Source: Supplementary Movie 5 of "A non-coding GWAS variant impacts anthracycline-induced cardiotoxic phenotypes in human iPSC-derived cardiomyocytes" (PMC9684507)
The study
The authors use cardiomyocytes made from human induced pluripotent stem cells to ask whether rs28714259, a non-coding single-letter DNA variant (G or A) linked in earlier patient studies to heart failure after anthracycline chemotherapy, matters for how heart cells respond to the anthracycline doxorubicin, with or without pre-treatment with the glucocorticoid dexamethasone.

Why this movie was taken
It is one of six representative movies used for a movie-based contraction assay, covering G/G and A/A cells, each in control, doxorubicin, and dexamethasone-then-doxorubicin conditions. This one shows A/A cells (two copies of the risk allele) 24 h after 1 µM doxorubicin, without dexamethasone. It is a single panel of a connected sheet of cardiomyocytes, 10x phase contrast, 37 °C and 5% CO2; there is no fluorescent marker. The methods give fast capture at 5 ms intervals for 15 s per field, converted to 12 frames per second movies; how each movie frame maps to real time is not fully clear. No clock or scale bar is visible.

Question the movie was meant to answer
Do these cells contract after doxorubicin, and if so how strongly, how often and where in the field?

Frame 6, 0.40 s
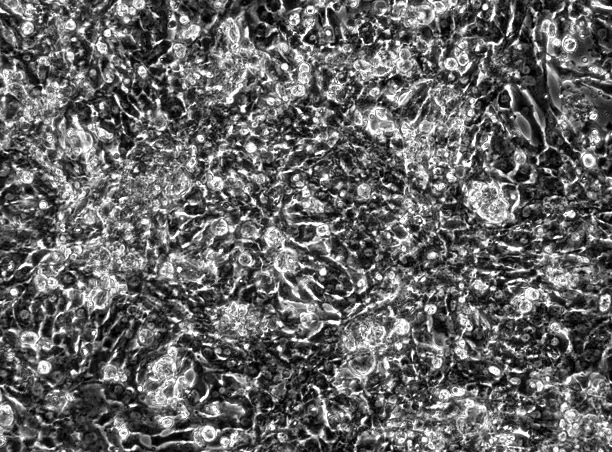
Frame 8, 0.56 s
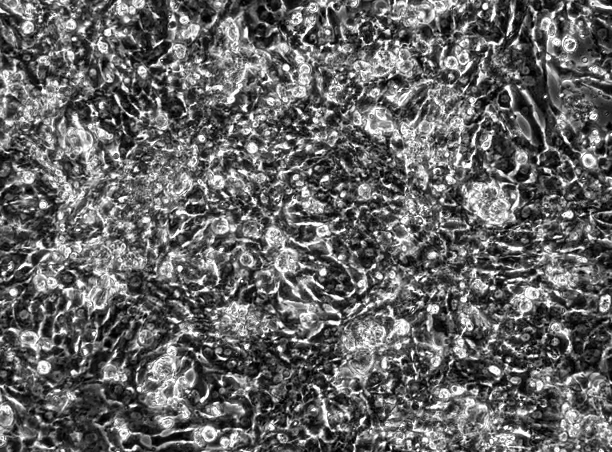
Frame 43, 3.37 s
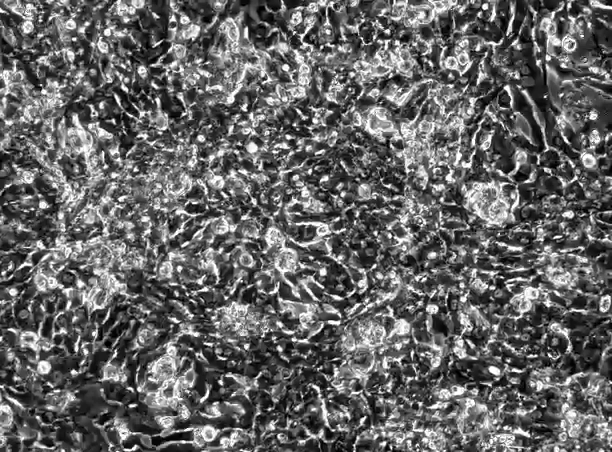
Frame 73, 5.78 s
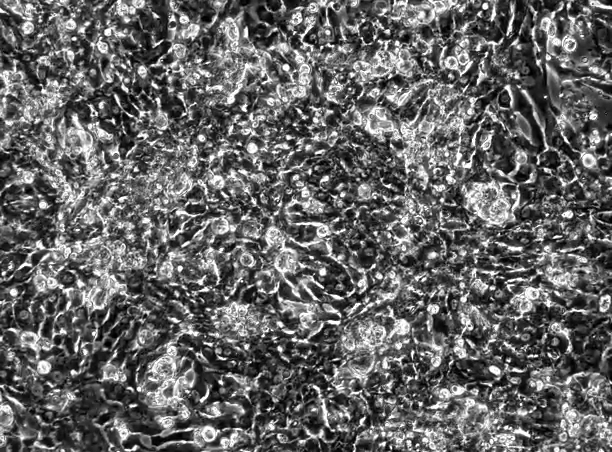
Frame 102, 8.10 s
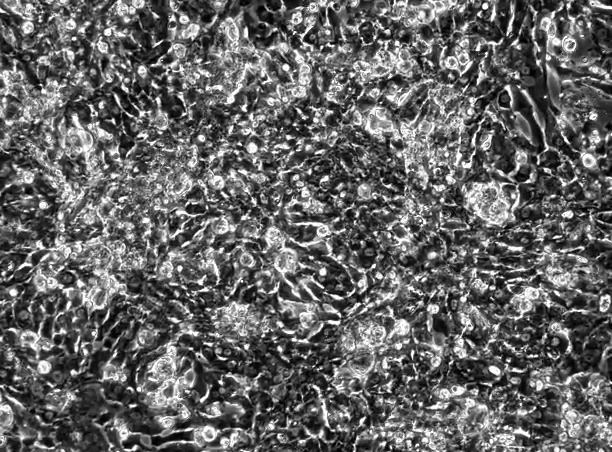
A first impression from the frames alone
The domed body acts like a toggle: one beat sets it after a near-constant delay, and the next beat resets it. Seen: the kymograph shows 13 late shifts, one per two sheet beats. Each begins roughly 0.2 s (two to three frames) after its sheet beat starts and persists until the next sheet beat, whether that comes about 0.48 or 0.64 s later. Its onset therefore has a stable delay, while its end follows the sheet and not a fixed relaxation time. The dome also shows a brief early disturbance on beats without a late shift, so it is not isolated from them. Inference: 2:1 recovery alone predicts the alternation but not a release timed by the sheet. A two-state mechanical structure that snaps one way on one beat and back on the next would explain both. Alternatively, locally delayed cells contract for a long time, and the new sheet beat merely masks their relaxation. A delay of 0.2 s is far longer than ordinary conduction across this field, so electrical activation would require very slow entry into the mound.

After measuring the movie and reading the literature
Heart-cell patch answers every second beat, late
In one movie of doxorubicin-treated human heart cells, a tiny patch gives an extra late tug after every second beat of the sheet (13 of 13 times); each tug already fades before the next beat, so it looks more like slow cells contracting every other time than a mechanical switch.

The cause of this motion cannot be tested in the movie: there is no voltage, calcium, pause or block. What can be tested is the motion, at one patch in one field.

The movie shows a sheet of A/A heart cells, 24 h after doxorubicin, beating 26 times in 15 s. Nearly all of it moves alike on each beat. At the domed body near (366,362) there is a strong half-rate component. After 13 of 13 alternate beats, and 0 of 12 complete intervening ones, the dome is first pulled down and right with the sheet, then about 0.17 s after the beat starts moves 1.3-1.6 pixels up and left of rest. The alternation, the delay and the early disturbance on every beat are real, though the delay (1.0-3.2 frames) is constant only to about one frame.

The shift is not held. In 13 of 13 it declines before the next beat, by two independent tracking methods, while intervening beats stay flat. But the decline is never complete: 45-80% remains when the next beat comes, and that remainder is gone by the first frame of the beat in 12 of 13. So the first reader was right that the end follows the sheet, and wrong that nothing fades before it.

In 13 of 13 late beats the motion converges on the same spot beside the dome, (360-362, 357-358), with inward motion on both sides; intervening beats show no such spot. That is what a contracting cell group would produce, and I favour a small, late, slowly relaxing group that answers every second beat, being still contracted when the next one arrives. Contraction and refractoriness are inferred; alternans with excitation on every beat remains a rival.

Three results count against or limit this. Full spontaneous return is never seen. The removal is more than two motions added together: 0.7-0.9 pixel left over changes the next pull by only about 0.2, so stretching by the sheet, a limit on dome travel, steepening relaxation or a leaking latch all stay open. Delay does not significantly depend on the preceding interval.

Local half-rate motion occurs in 2 of 5 other movies, both dexamethasone-plus-doxorubicin, and was not detected in 3, of which the two controls have few beats. The same late-shift cycle was not shown elsewhere. Nothing follows about genotype or drug.

The passages and Fig. 3 of the source paper report strength and rate; the uneven Fig. 3g traces carry no location or comment. The nearest paper, PMC6610482, shows delay and 2:1 block in paced human iPSC heart-cell sheets. This is one unpaced case of a known kind, and the simple toggle is not supported.

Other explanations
1. Two-state mechanical latch (first reader), about 8%. For: alternation, and removal at the next sheet beat in 12 of 13 within the first frame, more than addition predicts. Against: the shifted state is not held, 13 of 13 decline. Not fatal: 0 of 13 return fully, so a leaking, viscoelastic latch is not excluded. Test needed: pause in beating after a late beat; none occurs in the movie.
2. Contraction or calcium alternans, with the cells excited on every beat, about 15%. For: same motion. Against: no residual late shift on intervening beats (phases 4-7 mean -0.05 to 0.01 px). Test needed: calcium or voltage.
3. Multiphasic motion from unequal cells on rigid plastic, about 4% alone. Explains push-pull within a beat (PMC9299844), not strict presence on every second beat.
4. Independent half-rate pacemaker or re-entry locked to the sheet, about 3%. Late-to-late SD 0.96 frames against delay SD 0.7; weak test.
5. Artefact, under 1%. No repeated frames account for it (main frame-difference minimum 0.36); local; two tracking methods agree; shuffled labels do not reproduce it.

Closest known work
Nearest: PMC6610482 (opened). Atrial-like hiPSC-CM sheets under rapid pacing show conduction delay, regional block and 2:1 block by optical mapping. Same: delay plus every-second-beat response in human iPSC heart cells. Differs: patterned isthmus, paced at 5-7 Hz, electrical reading, no doxorubicin. Left as new: one spontaneous, unpaced example seen in motion after doxorubicin, and the removal of the leftover shift by the next sheet beat.
PMC4829862 (opened): islands of opposite-phase alternans in neonatal rat monolayers with low connexin43 and myofibroblasts. Same: small alternating islands. Differs: rat, paced, voltage.
PMC9299844 (opened): multiphasic local contraction in hiPSC-CM monolayers on rigid surfaces. Same: neighbours stretch each other. Differs: no every-second-beat pattern in the passages read.
PMC11666346 (opened): isoprenaline-induced alternans in hiPSC-CMs. Differs: tissue force and regional calcium, no small late patch.
PMC8904375 (opened): doxorubicin raises beat rate and irregular beating and prolongs action potentials in patient iPSC models. No local 2:1 pattern in the passages read. All five were read by keyword passages.

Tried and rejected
Flat hold until the next beat: rejected by two tracking methods, 13 of 13 decline. Delay against previous interval (rho -0.42, p=0.17) or next interval (rho 0.15, p=0.62): not significant. Late event triggering the next sheet beat: late-to-next-sheet SD 1.03 frames exceeds delay SD 0.7, not favoured. Simple addition of leftover shift and next pull: fails, partial carry-over only. Genotype or drug effect: one field per condition and beat rate confounded with treatment, no claim. A check returned no output and was rerun on smaller windows; in a check the later tests crashed on a software argument and were replaced by template matching, except the cycle-by-cycle count in Movies 3 and 6, which was not redone.

